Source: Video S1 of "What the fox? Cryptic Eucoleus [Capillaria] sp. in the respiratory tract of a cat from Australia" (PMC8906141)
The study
The authors set out to identify a capillariid nematode (a slender parasitic worm, Eucoleus [Capillaria] sp.) from the airways of a 12-week-old rescue kitten in New South Wales, Australia, which had lower respiratory signs. They used morphology and DNA sequencing, and compared it with worms from the tracheas of feral red foxes.

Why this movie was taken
It is part of the direct microscopic examination of the kitten's bronchoalveolar lavage (BAL, fluid washed from the lungs). It shows a single live adult female worm in that fluid, fresh and unpreserved. There is one panel, in transmitted light, with no stain or fluorescent marker mentioned. The paper's still images of this specimen label a uterus containing eggs, and a vulva with freed eggs beside it; the movie frames carry no labels. The exact optics and magnification of the movie are not stated. No scale bar, clock or frame interval is given, so real time and size are unknown.

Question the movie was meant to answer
What do the live female worm and its eggs look like in fresh lavage fluid, and what, if anything, changes during observation?

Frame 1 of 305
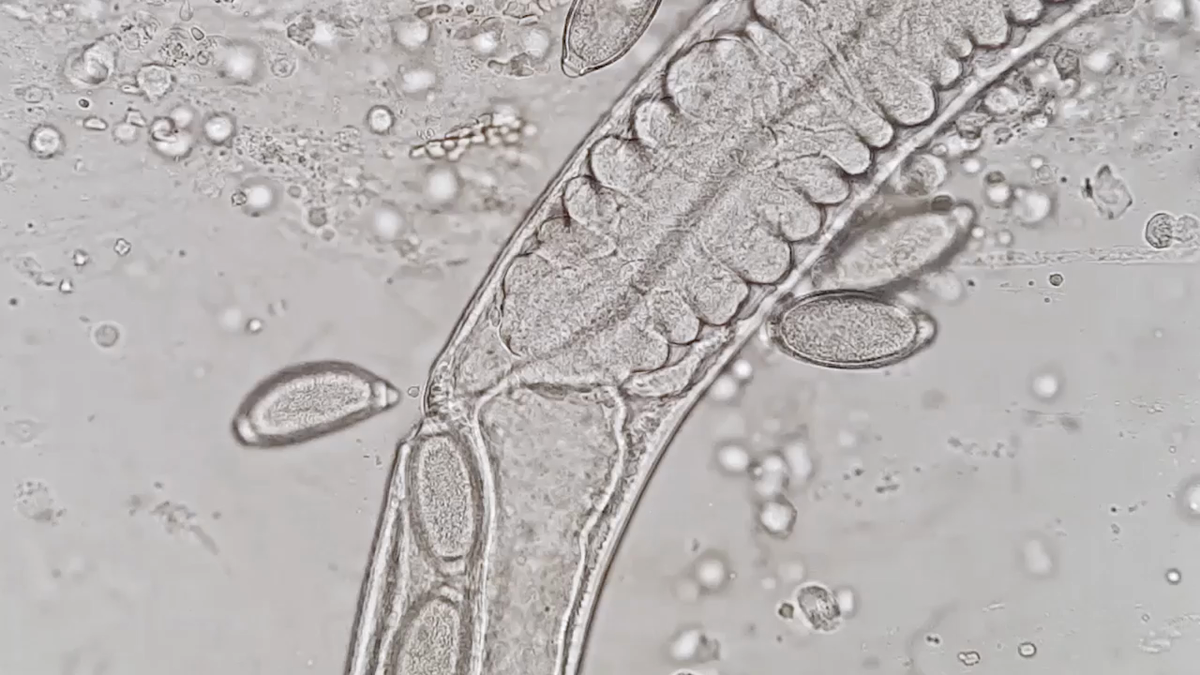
This is the mid-body of a live female capillariid, at the junction where her glandular oesophagus meets her intestine. The oesophagus is a fine tube embedded in the stichosome, a column of large secretory cells called stichocytes; in related whipworms these secrete proteins into the host mucosa (PMC8859434). Other capillariids have a single row of stichocytes, each ringed by transverse annuli (PMC4273703), so the granular lobes on both sides of the faint central line may be annuli of a few long cells rather than two rows of cells. They end where the broader, paler intestine begins. Beside the intestine, the reproductive tract holds plugged eggs in single file. The leading egg's front pole already sits in the gap between a step in the body wall and the tip of the wall behind it. That gap is probably the vulva, which in another capillariid opens at or just behind this level through a short, muscular vagina (PMC4273703).

Females of Eucoleus aerophilus, a lung capillariid, lay eggs without larvae, which embryonate over weeks outside the host (PMC10360280). The eggs here fit that: both retained and free ones have uniformly granular contents with no visible larva, and the free ones show a thick shell with a plug at each pole. Several already lie outside her among round cells and debris, presumably from the kitten's airways, so egg release before filming is likely but not witnessed. The movie can now test whether the retained eggs advance, and whether she moves.

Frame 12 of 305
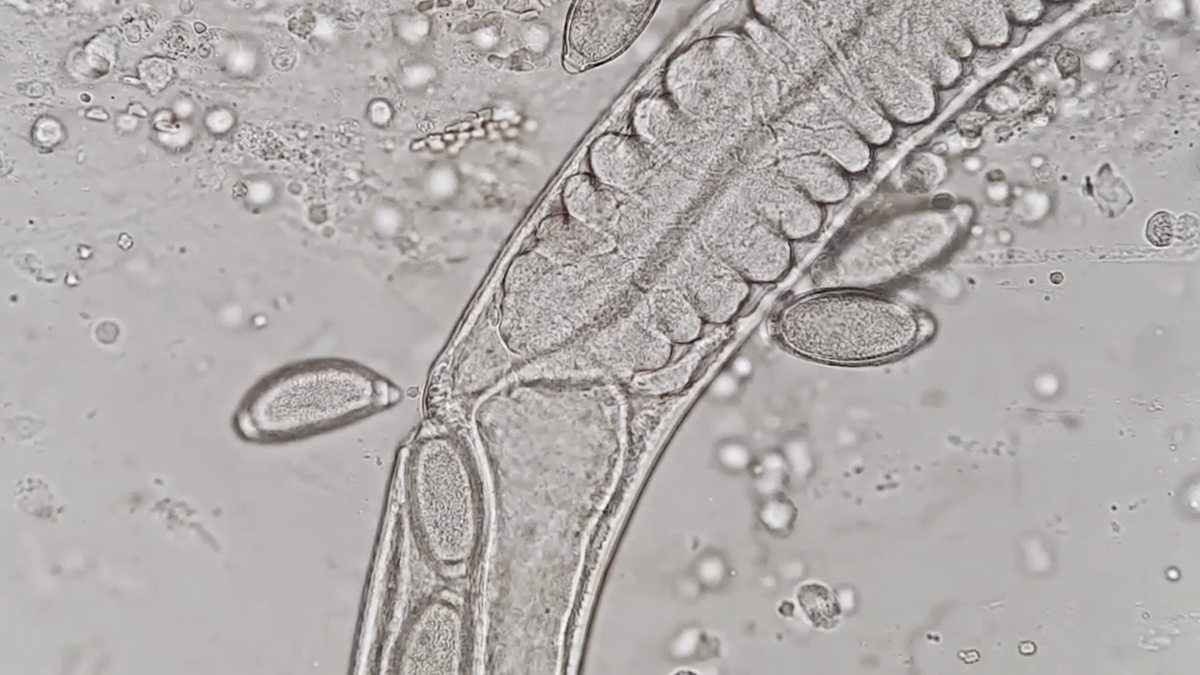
The female holds almost still over this short stretch, and no egg is laid. The leading egg stays in the gap of the presumed vulva with the next egg queued behind it. The rear vulval lip and the leading egg settle tailward together by only about 2% of an egg's length, so the egg keeps its place relative to that lip and there is no sign of a reverse contraction of the tract. The stichocytes, the oesophageal line between them and the front of the intestine keep their shapes, so neither body-wall bending nor a gut contraction is evident.

This stillness does not mean she is dead. In C. elegans, egg laying alternates between inactive and active states (PMC5142809), and she may be in such a pause. Cooling or confinement in the wet mount could also be slowing her, though nothing here distinguishes these. The free eggs keep their granular contents and plugs, as expected, since embryonation takes far longer than a brief observation.

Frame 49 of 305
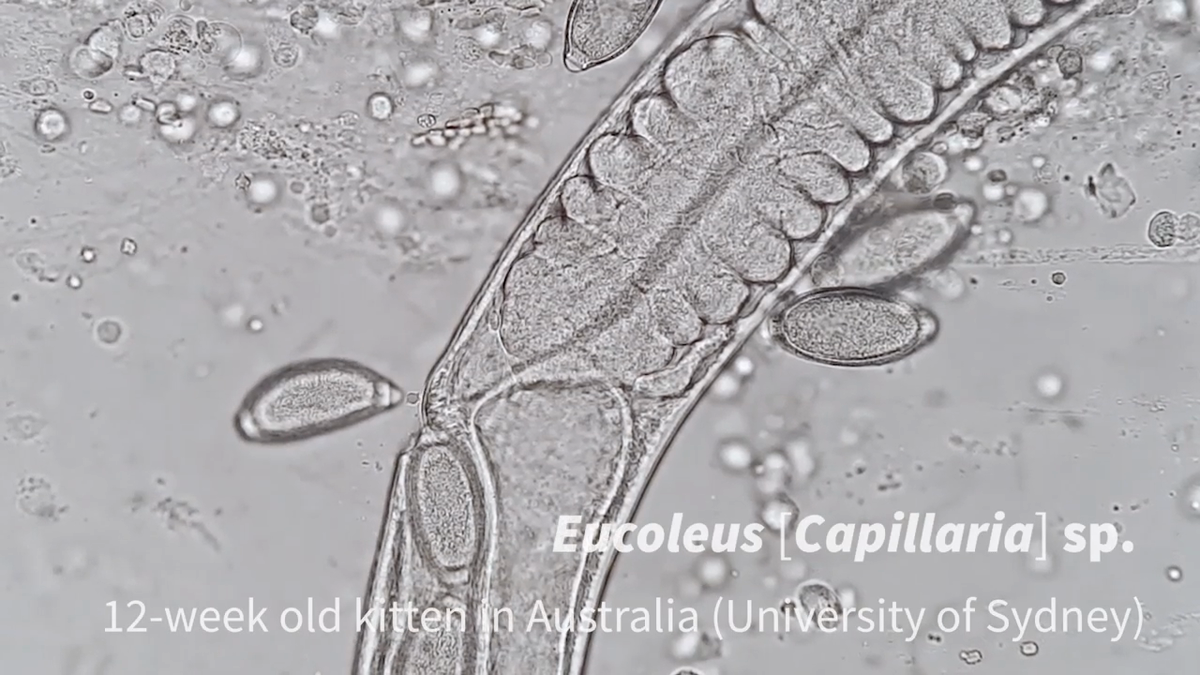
The female still lays no egg and does not visibly bend: the cuticle, stichocytes and front of the intestine keep their outlines. Her vulval region, however, eases tailward by about 5% of an egg's length while the free eggs and the debris on her other side hold their places. Both vulval lips and the leading egg make this shift together, so the egg neither advances on the opening nor backs away from it. A slight lengthening or settling of this stretch of body would explain it; it is not evidence of a squeeze along the reproductive tract. The caption now crosses the next egg, so its spacing is harder to judge.

The free eggs keep their plugs and granular contents, with no sign of swelling or collapse. Their shells therefore appear to be holding in the lavage fluid, as expected of the tough, multilayered shells known from related nematodes. So far she is retaining her eggs rather than expelling them, which fits a pause between laying bouts but could equally mean the tract is inactive.

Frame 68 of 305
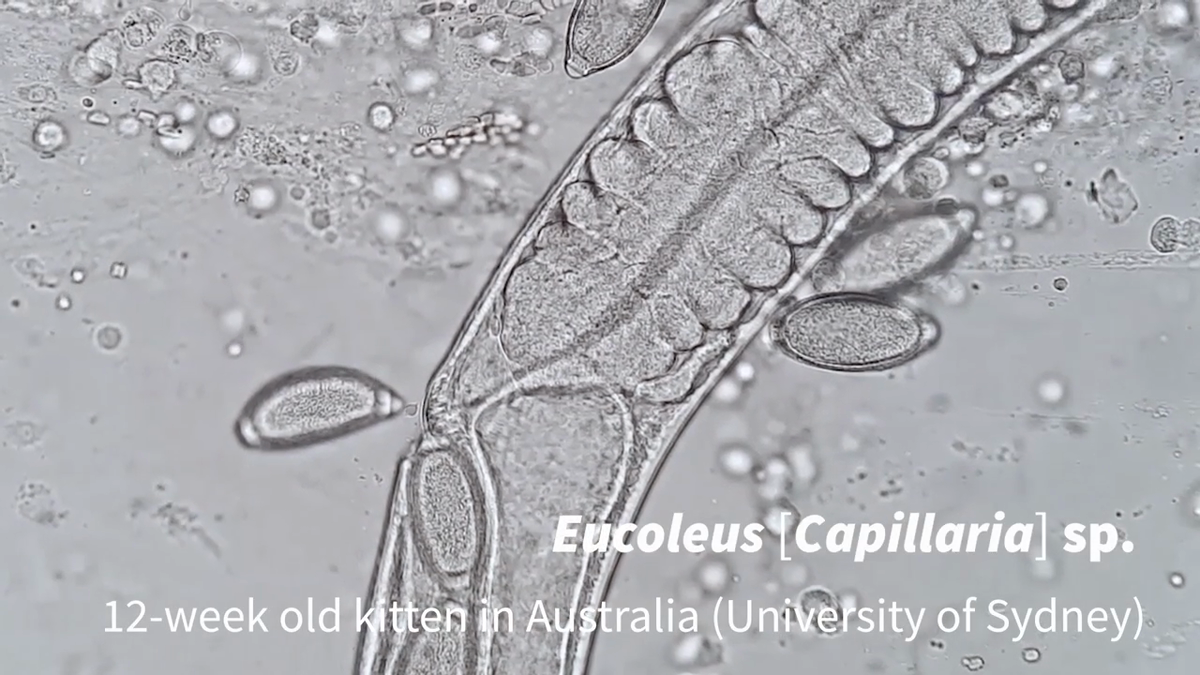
The female remains quiet and keeps her eggs. The leading egg sits at the same place in the presumed vulva and keeps its outline, so the tract has neither pushed it forward nor squeezed it back. It shifts very slightly, but the vulval lips, the intestine's front edge, the free eggs and much of the surrounding debris shift in the same direction by a similar amount. That is drift of the preparation or stage, not muscle contraction.

A few small particles in the open fluid beside her travel further than the eggs do, so the lavage fluid is probably flowing gently around her. Her stichocytes stay packed along the oesophagus with no evident emptying or peristaltic narrowing, although secretion at the molecular level would not show in unstained transmitted light. The free eggs keep their plugs and granular contents, so this flow is not visibly damaging them.

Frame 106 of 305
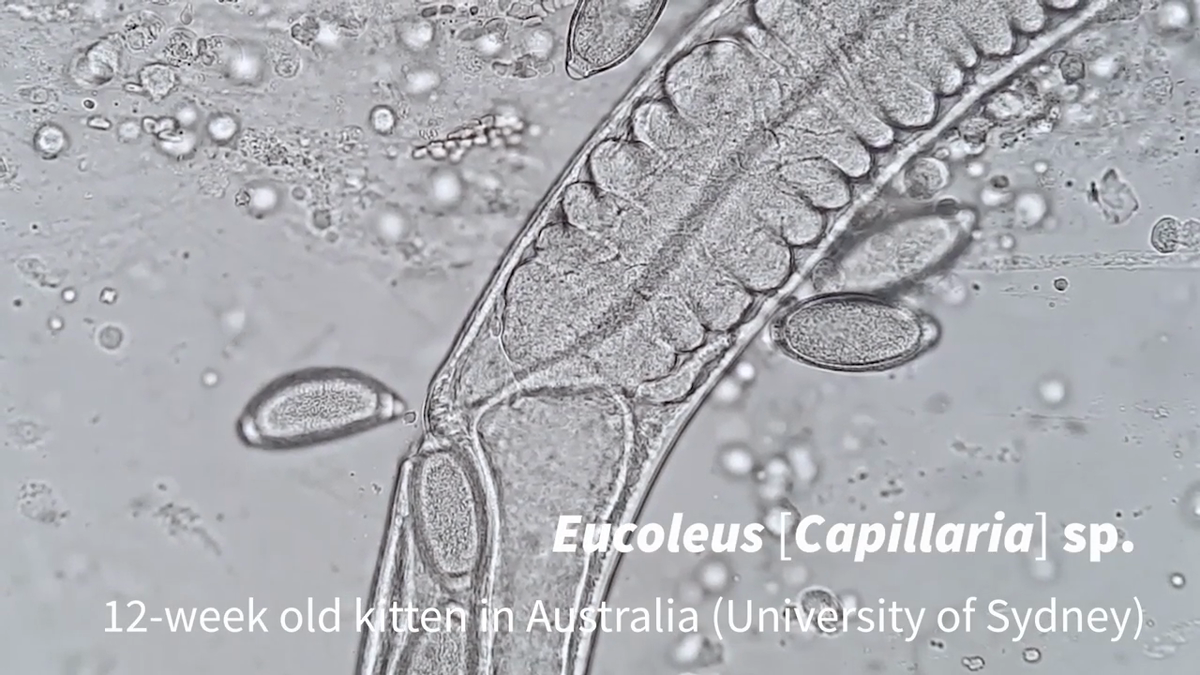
The female stays quiet and lays no egg. The leading egg keeps its shape and its place in the presumed vulva, and the stichocytes, oesophageal line and front of the intestine also hold their outlines. There is no progressive movement in either direction, so her uterine and vaginal muscles are either between contractions or inactive. The background calls her live, but nothing here independently shows muscle activity.

Small particles in the fluid near the vulva change position relative to one another, while the free egg beside it stays put with one plug pointing toward her body. The fluid is thus still moving gently, and Brownian motion may add to the smallest shifts. The egg is probably too large to be carried, or is resting on the glass or sticking lightly. Its position would suit recent release from the vulva, but chance settling would look the same.

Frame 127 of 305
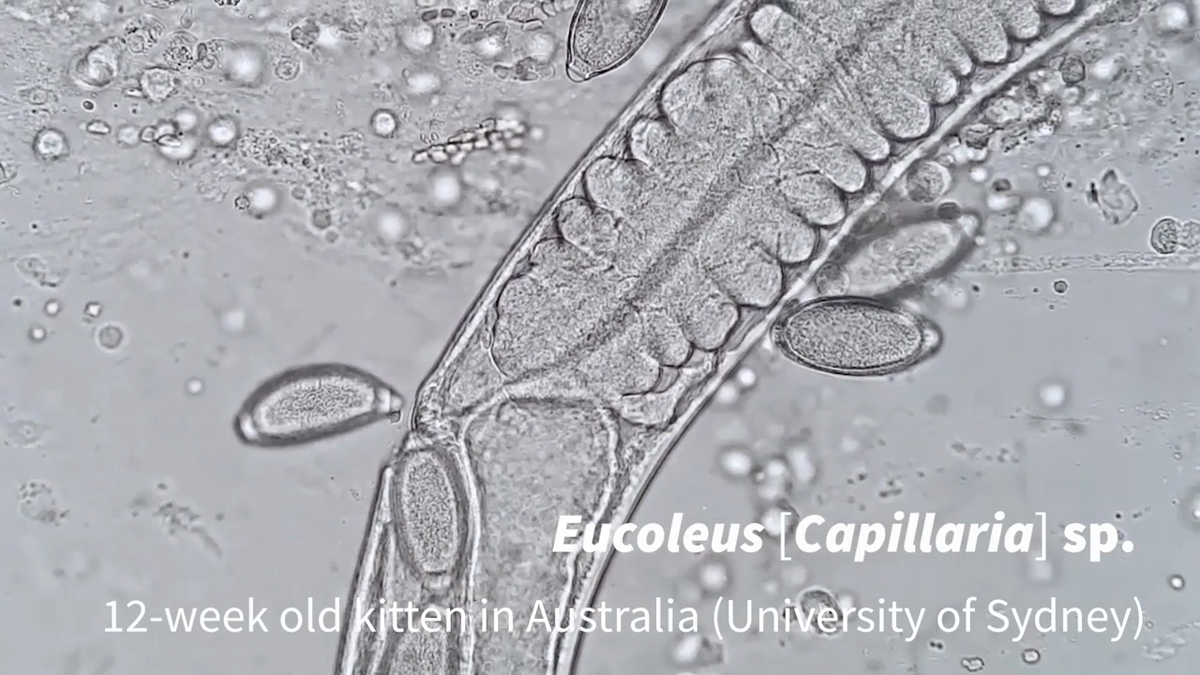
The female now moves, the first clear movement in this movie. After staying almost still for most of the interval, her body slides slightly tailward from about frame 121, by roughly an eighth of an egg's length, and the region behind the vulva shifts toward its vulval side. The stichocytes, the front of the intestine and the presumed vulva all move, while the free eggs and most debris nearly hold their places, so stage drift cannot explain it. Longitudinal body-wall muscle, working against her pressurised body cavity, probably drives the movement, perhaps contracting outside the field. A passive pull on the unseen part of her body is less likely. This favours a pause over the lasting inactivity considered earlier.

The leading egg is carried sideways with her but no longer shares the tailward slide: in the last few frames it gains about 5% of its length on both vulval lips. The reproductive tract is therefore probably starting to push it just after the body begins to move. No egg emerges. The free egg outside seems nearer the vulva mainly because her body approaches it. The oesophageal line stays continuous and the stichocytes show no obvious emptying.

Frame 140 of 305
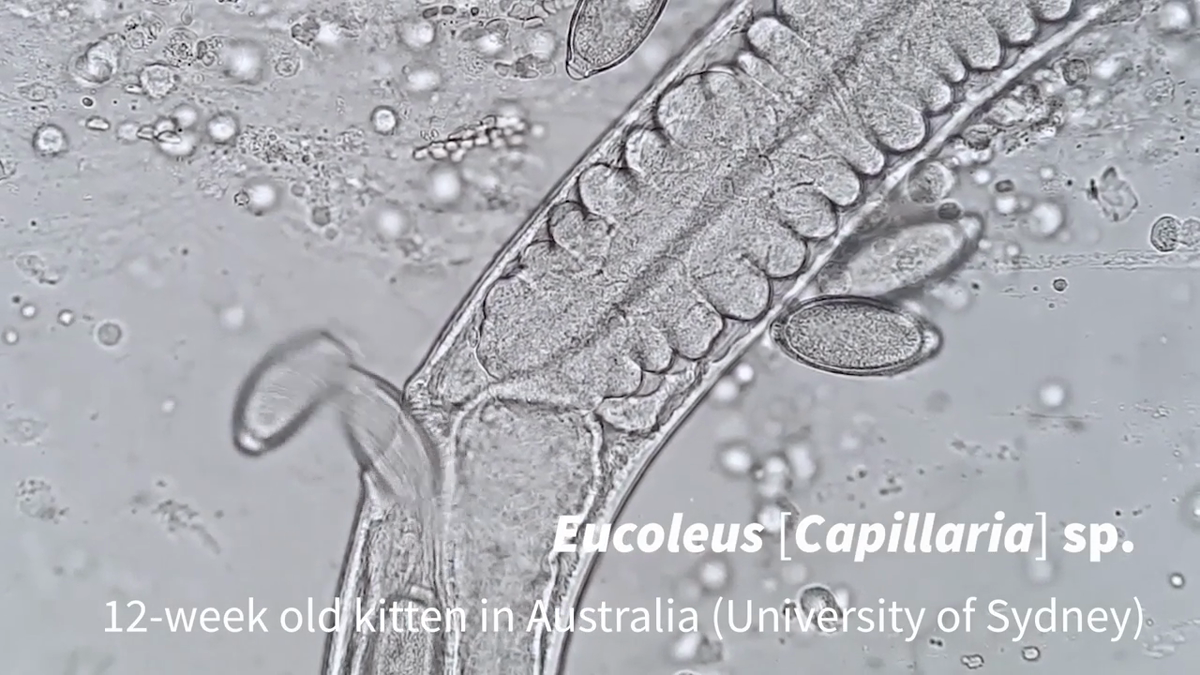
The female is now laying an egg, which confirms the step in her body wall as the vulva. The leading egg first advances slowly and steadily past the rear lip, by nearly a fifth of its length from about frame 125 to 136, while her body edges slightly further toward its vulval side. The egg then tilts outward, its front pole parts the lips and touches the free egg outside, and it shoots through within about four frames, so fast that it blurs, its rear still apparently within the vulva. Eggs on her other side hold still, ruling out a jolt of the preparation.

This slow start and sudden release suggest that vaginal or uterine muscle squeezes against a resisting outlet until the vulva yields. Internal body pressure, perhaps raised by the preceding body movement, probably helps; the muscles themselves cannot be resolved. The egg queued behind advances too, but less, so the gap between the two eggs widens clearly. The squeeze thus probably acts mostly behind the leading egg, as a short muscular vagina would. The free egg outside is already tilting on contact before it blurs, so the emerging egg itself strikes it. The earlier stillness was therefore a pause, and her egg-laying machinery still works in lavage fluid.

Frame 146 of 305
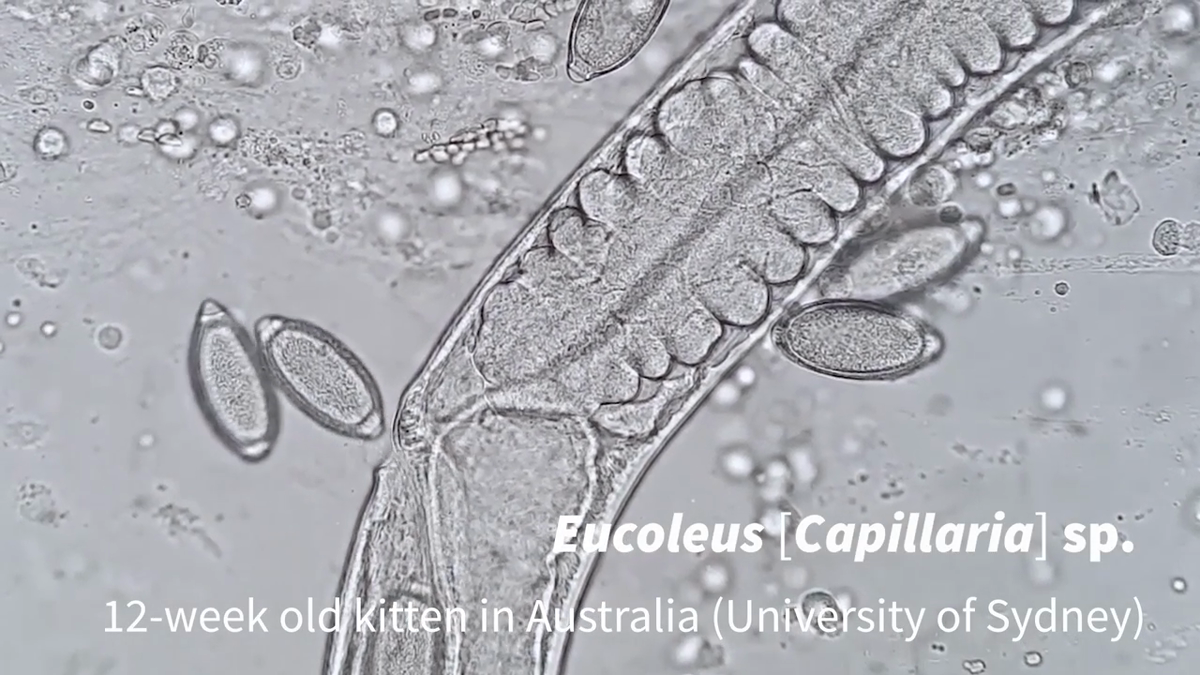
The female completes the laying: the egg clears the vulva almost at once, and the opening closes behind it. Its rear plug briefly rests against the vulval lips, then the egg moves slowly away, leaving a narrow gap. That abrupt slowing is expected for so small an object in viscous fluid, which stops coasting almost as soon as the push ends. Weak fluid flow or recoil of the lips probably causes the remaining drift.

The front lip settles back into folded tissue, while the intestine broadens into the space the egg occupied. Both changes suggest elastic recoil and redistribution of internal pressure, though active muscle closure could contribute. The next egg stays well back in the tract, so this push releases only one egg.

The new egg shoves the older free egg aside and turns it, supporting contact over fluid surge alone. The new egg has granular contents, an intact shell and both plugs, with no visible larva, so it leaves her apparently unembryonated and undamaged.

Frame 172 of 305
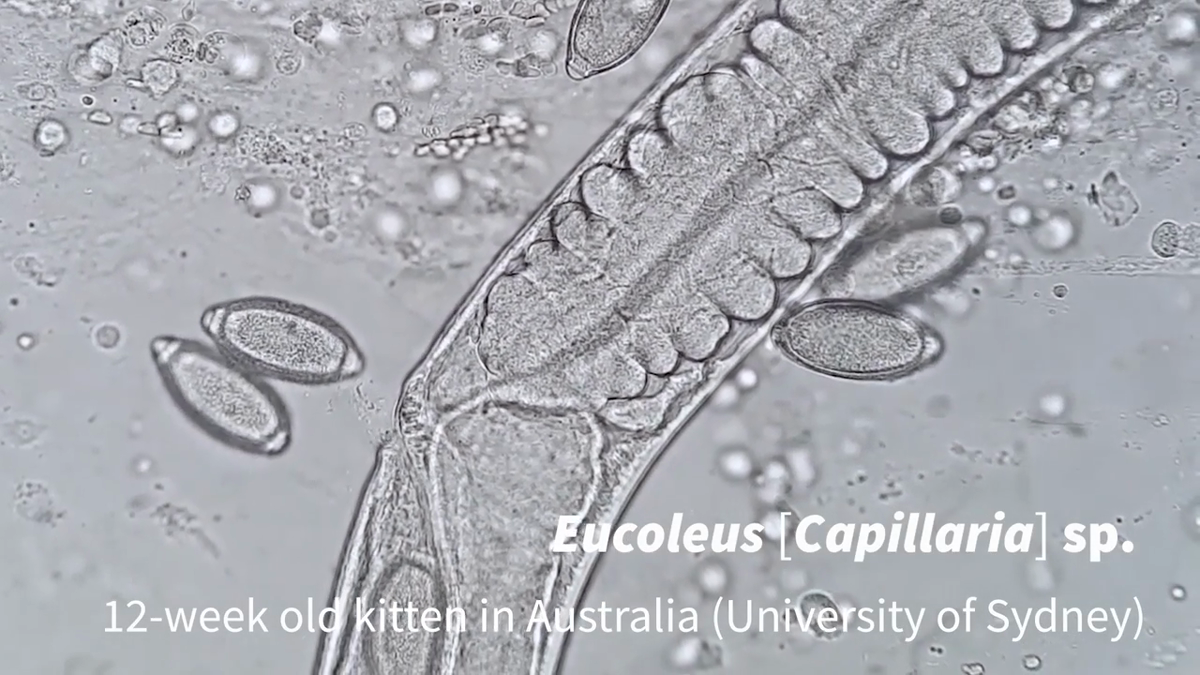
The female is already bringing her next egg forward: its front pole moves headward, mostly after frame 163, as the vulval lips edge headward too. Much of that motion is shared with the body, but the egg still gains slightly on the vulva, by somewhat less than a tenth of its length. Her uterine muscle is probably pushing gently again, although a small body-wall contraction could help raise pressure or shorten the path. Laying may therefore continue as a series, one egg at a time.

Fine, wispy strands trail from the vulva toward the new egg from about frame 150 and spread outward as the eggs retreat. They are probably fluid or secretion from the reproductive tract discharged with the egg, though debris drawn into its wake is possible. If they are still leaving her, the opening is not fully sealed, as my last note implied. Behind the vulva, the emptied tract has collapsed into fine folds.

The two free eggs keep moving away and turn together in contact, while the eggs on her other side stay put. Such persistent, local motion now favours flow near the vulva over brief lip recoil, and the paired turning suggests their shells adhere lightly.

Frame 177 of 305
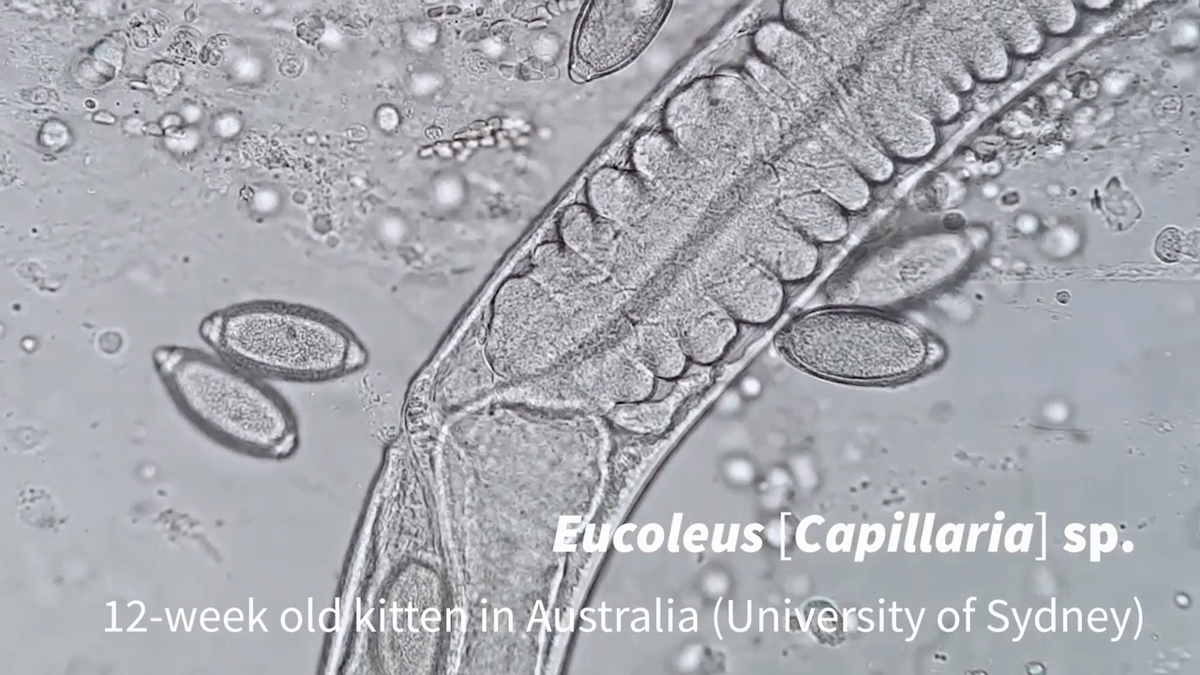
The female shifts slightly headward and away from her vulval side, mostly late in this short interval, and lays no further egg. The whole preparation drifts a little, but her stichocytes, front of intestine and vulva shift more than the free eggs and debris do, so part of this is her own motion. It runs opposite to the tailward, vulva-side slide before laying, which would fit relaxation or recoil of her longitudinal body-wall muscle. A new contraction outside the field is also possible.

Her next egg is carried along with her and gains no clear ground on the vulva, so the uterine push suggested in my last note is not visibly continuing. It may be between squeezes.

The gap to the two laid eggs widens mainly because she moves away. They turn slightly together and remain in contact, weakly supporting adhesion of their shells, though shared flow could do the same.

